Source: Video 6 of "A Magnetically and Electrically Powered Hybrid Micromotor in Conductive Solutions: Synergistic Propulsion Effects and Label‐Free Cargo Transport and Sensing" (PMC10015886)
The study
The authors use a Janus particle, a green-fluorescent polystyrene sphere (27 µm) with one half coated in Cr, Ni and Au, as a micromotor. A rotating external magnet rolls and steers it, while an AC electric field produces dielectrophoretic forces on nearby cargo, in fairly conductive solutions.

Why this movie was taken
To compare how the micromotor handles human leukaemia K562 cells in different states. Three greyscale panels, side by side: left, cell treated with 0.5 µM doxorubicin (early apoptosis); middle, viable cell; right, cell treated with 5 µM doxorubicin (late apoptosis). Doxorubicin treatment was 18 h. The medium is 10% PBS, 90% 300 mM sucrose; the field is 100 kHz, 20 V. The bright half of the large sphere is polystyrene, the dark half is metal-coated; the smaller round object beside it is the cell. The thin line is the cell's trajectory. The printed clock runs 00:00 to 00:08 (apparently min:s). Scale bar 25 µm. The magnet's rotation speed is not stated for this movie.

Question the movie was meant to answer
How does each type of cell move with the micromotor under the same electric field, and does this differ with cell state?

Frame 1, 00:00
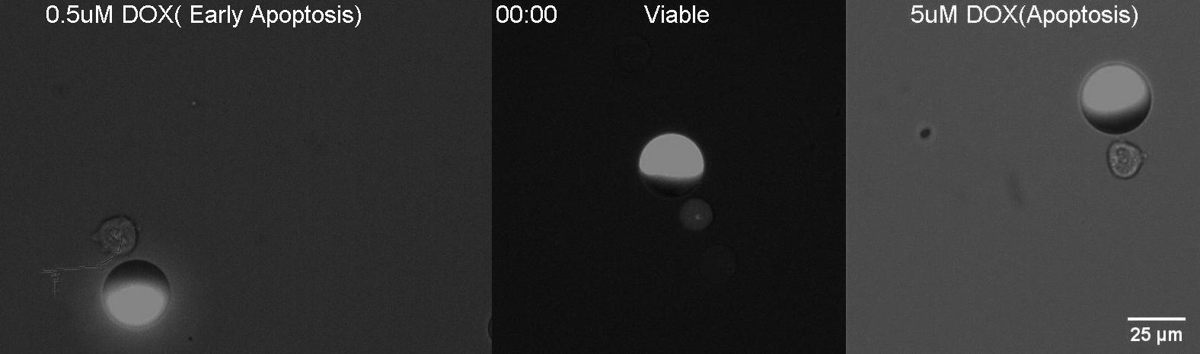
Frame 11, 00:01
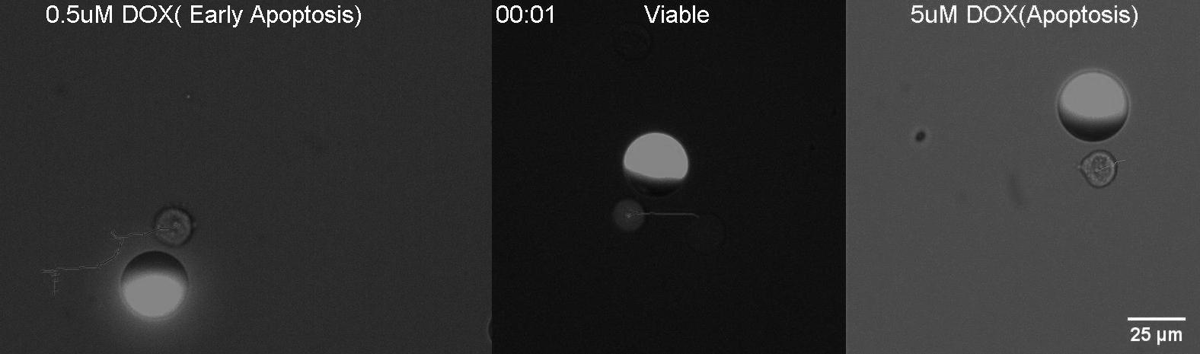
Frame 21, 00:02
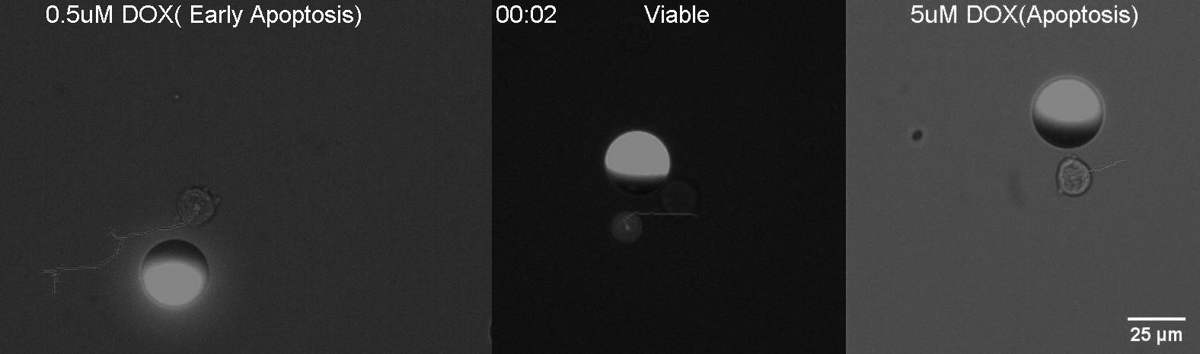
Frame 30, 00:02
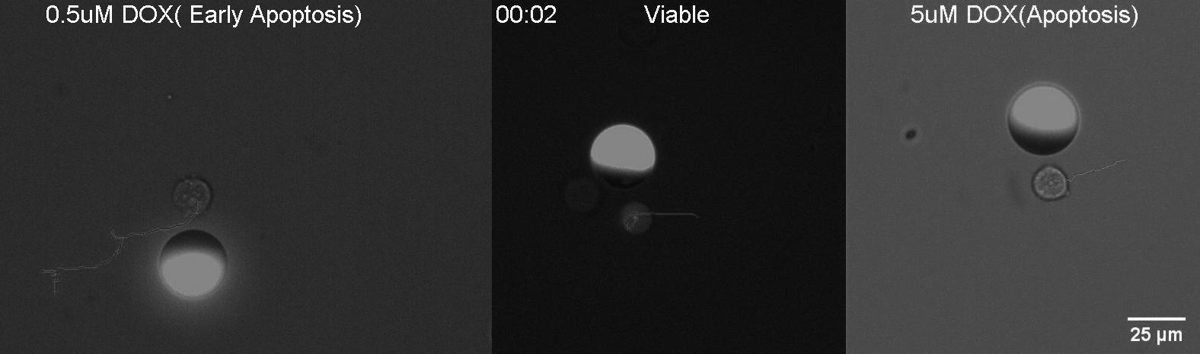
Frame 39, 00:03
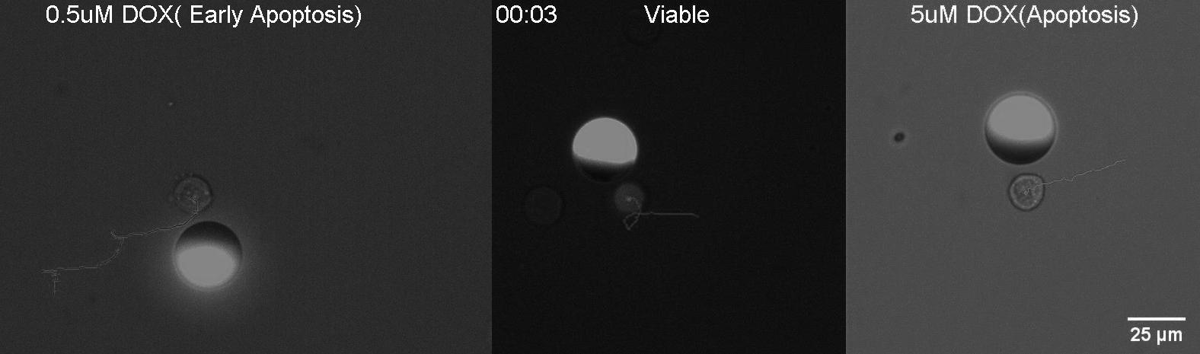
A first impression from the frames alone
Cells move inward when behind the motor and outward when ahead of it. Frames: the faint second cell starts behind and to the side, closes roughly 30 µm sideways by about frame 26, sweeps forward, then moves some 20 µm outward once it leads. The labelled cell does the same on a smaller scale: outward while leading (about 10-19 and 46-53), inward while trailing (28-39 and 62-71). Established knowledge: time-averaged dielectrophoresis depends on field strength and would be roughly the same fore and aft if the motor and field are symmetric about its metal axis. A force that changes sign from rear to front therefore points to flow, with inflow behind and outflow ahead. This fore-aft asymmetry is a signature the notes do not use, and it could separate flow from electrical force without extra data.

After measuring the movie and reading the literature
Cells drift in behind, out ahead of micromotor
Beside a rolling magnetic bead, the two viable cells flagged moved in towards its side while behind it and out while ahead of it, probably because the rolling bead stirs the fluid, although the tests that would prove this could not be run.

The decisive tests are missing. No clip with the motor still and the field on was measured, rotation was not reversed with the metal side fixed, and cell height is unknown. What follows separates what is seen from what is inferred.

Seen: both viable cells named by the first reader (2 of 2) moved in while trailing a left-rolling bead and out while leading it. The faint cell went from 43 to 13 µm sideways, then to about 38 µm, reversing in the frame it drew level (25/25 frames inward, 27/27 outward). The labelled cell made two loops with the same phase, reversing within about four frames of drawing level.

Seen, but only partly fitting: a third cell on the polystyrene side was outward in all 19 frames ahead, yet inward in only 33% of 58 frames behind in the lab frame, reversing about 20 frames late. The early apoptotic cell fits in the motor's frame (87% outward ahead, 85% inward behind), but in the lab frame was inward in only 35% of its behind frames. The late apoptotic cell stayed near the pole with no cycle in the motor's frame.

Inferred: flow from the rolling sphere is the main cause, about 70%. One cell in Video 5 with no electric field shows the same signs, from 29 rough steps, six of them behind. Video 7 shows a cell pushed head-on before the field is on, which does not test sideways motion. The three looping or passing cells reached four to seven times the motor's speed, which points to rotation.

A near-wall rotation model gives the right in/out sign, but so does simple forward motion. The model also gives backward flow abreast at low heights, where the two named cells moved fast forward, and is about ten times too weak at 30 rpm for the third cell. Rotation as the dominant source is therefore only about 45%, and electrical force varying with the motor's wobble is not excluded.

The paper plots these paths in Fig 6E as spirals caused by weak electrical hold during rolling, and simulates rolling flow in vertical planes. In what I read it does not state the fore-aft rule or use the bystander cells. Figs 1, 2, 5 and the supplementary figure images were not viewed. The nearest opened paper, PMC13430672, describes beads on cycloidal paths beside a rolling magnetic platelet.

What is left is a modest new case of a known kind, counted in one cell per track. It does not establish a rule for viable cells generally, nor the mechanism.

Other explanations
1. Flow from forward motion or floor friction. Gives the same in/out sign at every point computed, and the head-on push. As sole cause it does not explain cells overtaking the motor or the third cell's backward drift to about frame 46. About 25% as main flow source.
2. DEP as main cause, including a time-varying force from wobble of the metal interface. The gradient-force argument against closed loops holds only for a steady force; wobble was not tested. For: the late apoptotic cell is held with no cycle in the motor frame, and the paper measures stronger nDEP for it. Against: the Video 5 no-field segment and the polystyrene-side cell. About 15%; as a contributor, likely.
3. Electro-osmotic flow at the metal half. Should be roughly symmetric fore and aft. About 5%; not tested.
4. Drift or stage motion. Cannot make the named cells' repeated reversals, but could explain part of the third cell's outward phase (speck drift about 0.08 µm/frame of its 0.42) and its late reversal. About 5% as main cause.
5. Contact or coupling of the labelled and faint cells near frames 20-30. Possible for the first loop; the labelled cell's second loop and the left panel occur without it. About 5%.

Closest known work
Nearest opened besides the source: PMC13430672 (Nano Lett 2026, passages read). Rolling magnetic platelets make microvortices at their two sides and carry 3.3 µm beads on cycloidal paths, 'periodically approaching or moving away', driven by magnetic field. Same kind of motion; differs in platelet rather than sphere, beads rather than cells, no DEP.
PMC10015886 (source, opened): same loops as spiral trajectories, plus rolling-flow simulations.
PMC9586970 (opened, passages): CFD of rotational flow round microrollers; no side-cargo in/out rule in those passages.
PMC10511535 (opened by keyword): no matching statement in what was returned.
PMC5709445 (search listing only, not opened): shuttles moved by magnetic field with DEP cargo.
Near-wall rotlet flow is established theory, recalled and recomputed, not read in a paper here.
Left as new: only that the sign rule holds for these cells, and that bystander cells and field-off clips can help separate flow from electrical hold.

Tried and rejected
- First track of the third cell jumped to the panel edge; replaced by a dark-ring search checked by eye.
- Looping cells' correlation as proof of flow: rejected, it follows from the loop.
- In/out sign as proof of rotation: rejected, forward motion gives the same sign.
- Model amplitude at 30 rpm: about tenfold too small.
- Model forward speed abreast at low heights: wrong sign for the named cells.
- Lab-frame 'inward when behind' fails in most frames for the left (35%) and third (33%) cells.
- Video 7 as a replicate of the sideways rule: rejected, motion was head-on.
- My first report said the first reader's refuter had been tested; it had not. I tested rolling without field, not field without rolling.
- Video 5 motor tracking used disc matching with stage jumps removed and only an eye check.

